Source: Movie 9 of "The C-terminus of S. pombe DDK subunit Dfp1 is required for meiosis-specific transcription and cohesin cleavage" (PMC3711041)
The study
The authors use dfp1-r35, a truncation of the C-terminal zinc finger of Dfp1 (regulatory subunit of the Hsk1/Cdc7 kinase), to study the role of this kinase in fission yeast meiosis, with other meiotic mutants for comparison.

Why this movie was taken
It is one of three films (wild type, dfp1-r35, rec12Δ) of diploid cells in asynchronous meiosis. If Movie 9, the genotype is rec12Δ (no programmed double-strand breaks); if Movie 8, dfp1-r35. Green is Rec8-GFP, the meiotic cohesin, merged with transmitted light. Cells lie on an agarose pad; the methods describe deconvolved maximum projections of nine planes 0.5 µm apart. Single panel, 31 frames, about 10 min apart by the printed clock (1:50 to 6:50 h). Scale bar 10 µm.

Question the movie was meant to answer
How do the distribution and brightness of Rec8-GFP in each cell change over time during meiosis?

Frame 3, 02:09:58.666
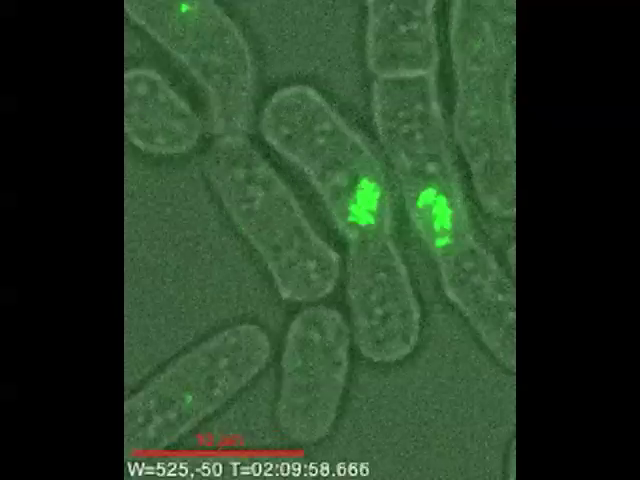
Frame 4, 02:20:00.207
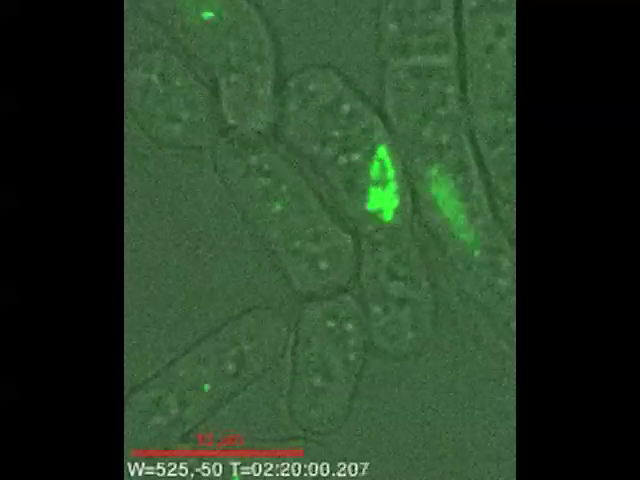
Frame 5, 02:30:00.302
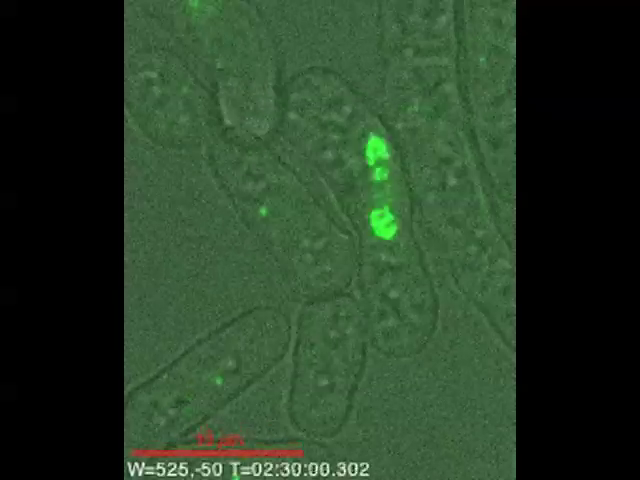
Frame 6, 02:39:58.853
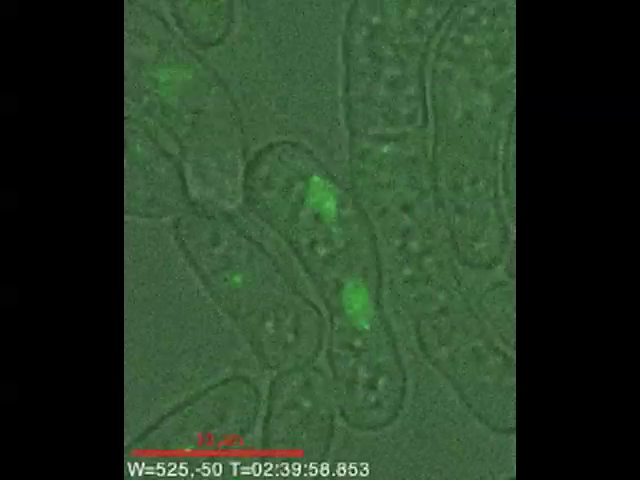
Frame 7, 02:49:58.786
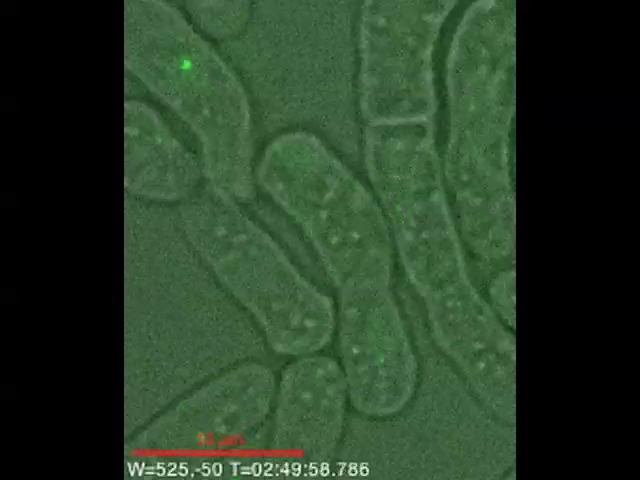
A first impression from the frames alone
The order of chromosome separation and arm Rec8 loss seems to differ between two neighbouring meiotic cells. Seen: at 2:30 the central cell has two saturated Rec8 masses about 4 µm apart, with a smaller lagging body and faint haze between them; both become dim ovals by 2:40. The second cell had a nearly detached clump at 2:09, but at 2:20 it shows one continuous dim spindle-shaped haze rather than two bright masses or two ovals. Known: chiasmata backed by arm cohesin normally hold homologues together until separase acts. Inference: in the central cell some homologues may have lacked chiasmata and moved apart before cleavage, or cleavage lagged behind the spindle, while the second cell cleaved before its nucleus divided. Ten-minute sampling could also catch one process at different moments. The genotype (dfp1-r35 or rec12Δ) is uncertain and decides which explanation is more likely.

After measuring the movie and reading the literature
Cohesin loss timing varies between neighbouring mutant cells
In this dfp1-r35 fission yeast movie, one cell's chromosomes separate by about 4 µm while still bright with the glue protein Rec8, and a neighbour loses about half its displayed Rec8 before any visible split, fitting the spread in timing the source paper already plots.

What cannot be tested comes first: with 10 min frames and no spindle or DNA marker, this movie cannot establish the order of Rec8 cleavage and division. Established knowledge is that separase cuts arm Rec8 at meiosis I, freeing homologues tied by chiasmata.

The pixels do show the contrast described. Of three dfp1-r35 cells losing Rec8 here, one (central) has two near-equal bright masses with centres 4.1 µm apart at frame 5, as bright in total as before splitting (807 v 840), and only then becomes two dim ovals (147, 150). One (the neighbour) drops from 738 to 380 by frame 4, as a single dim bar. The third goes from bright to haze in one step and says nothing. Both contrasting cells share frame 4, and capping the bright signal leaves the difference, so scaling or bleaching is not the cause. The split is present or absent at every relative threshold. The length gap is not robust in size: 6.2 v 5.4 µm at half-maximum but 6.4 v 6.1 at a quarter. Also, a dim bar may be released Rec8 filling an undivided nucleus, so it need not show where the chromosomes are.

The genotype is settled: the supplement prints frame 3 of this file as Movie 8, dfp1-r35, and Fig. 6A uses this cell.

In the one scorable wild-type cell, a bright mass becomes two dim ovals 6.9 µm apart in one interval; a brief bright separated stage could be missed. In rec12Δ, one of two cells separates with bright masses 6.2 µm apart; they stay visible for 40 to 50 min, though the upper one fades from 343 to 174. The other dims as it splits, 451 to 260. So separation with Rec8 bright occurs without programmed breaks, but not in every such cell.

I favour variable, sometimes late, Rec8 removal in dfp1-r35 (about 60%) over sampling of one course (about 30%). Weak phosphorylation and scarce chiasmata are plausible causes, untested here; recombination is strongly reduced, but the paper's mean delay is not significant and, in budding yeast, DDK loss alone barely alters Rec8 timing.

The paper already reports the main point: Fig. 6F plots loss from 0 to 50 min after division in dfp1-r35 against 10 min in wild type, and the text calls this variation large. Left over is one neighbour's dim bar in one frame. I score it low.

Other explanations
1. Sampling of one common course (about 30%). For: the wild-type cell passes from one bright mass to two dim ovals 6.9 µm apart in one interval, so a brief bright separated stage may be missed; small length gap. Against: a fixed length for Rec8 loss would have to lie above the central cell's and below the neighbour's length at every threshold tried; the paper's larger spread.
2. The two signals show different things (part of 1, or alone about 10%): bright Rec8 marks chromosomes, while the dim bar may be released Rec8-GFP filling a still-undivided elongated nucleus, so chromosomes inside it could already be apart. Nothing here tests it; it weakens 'cleaved before division'. 
3. Chiasma loss with normal cleavage time: a possible part-cause for the central cell; chiasmata were not seen. 
4. Projection tilt or overlap hiding a split: not excluded, less likely for a long in-plane bar. 
5. Bleaching, focus or display scaling (under 3%): both cells share frame 4; capping leaves the contrast.

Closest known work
Nearest: PMC3711041 (opened; source). Same cell shown and same variable timing plotted. Left over: only the neighbour's dim undivided bar and the length comparison. 
PMC2994640 (opened, passages; budding yeast): Rec8-GFP vanishes as securin is lost and poles separate; non-phosphorylatable Rec8 persists and blocks MI; SPO11 deletion restores MI. Same principle, but there loss of DDK alone has little effect on Rec8 timing, which counts against a simple kinase account. 
PMC4439085 (opened, passages; fission yeast): casein kinase 1 is needed for timely Rec8 cleavage; different kinase. 
PMC8061696 (opened, passages; fission yeast): centromere attachment at MI without chiasmata; no Rec8 loss timing in the passages read.

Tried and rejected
Bleaching, focus or scaling: rejected. rec12Δ genotype for this file: rejected. Unequal masses in the central cell: not found, 2.4 v 2.5 µm2. A secure length difference: weakened by the threshold test. Neighbour's later nuclei: none above threshold from frame 5, no clear spores. More wild-type cells: the rest of s8 was scanned; a second bright nucleus is cut by the frame edge or lost from view, none scorable through MI. Searches found no published cell-by-cell comparison of Rec8 loss with nuclear length; the search covers titles and abstracts only.

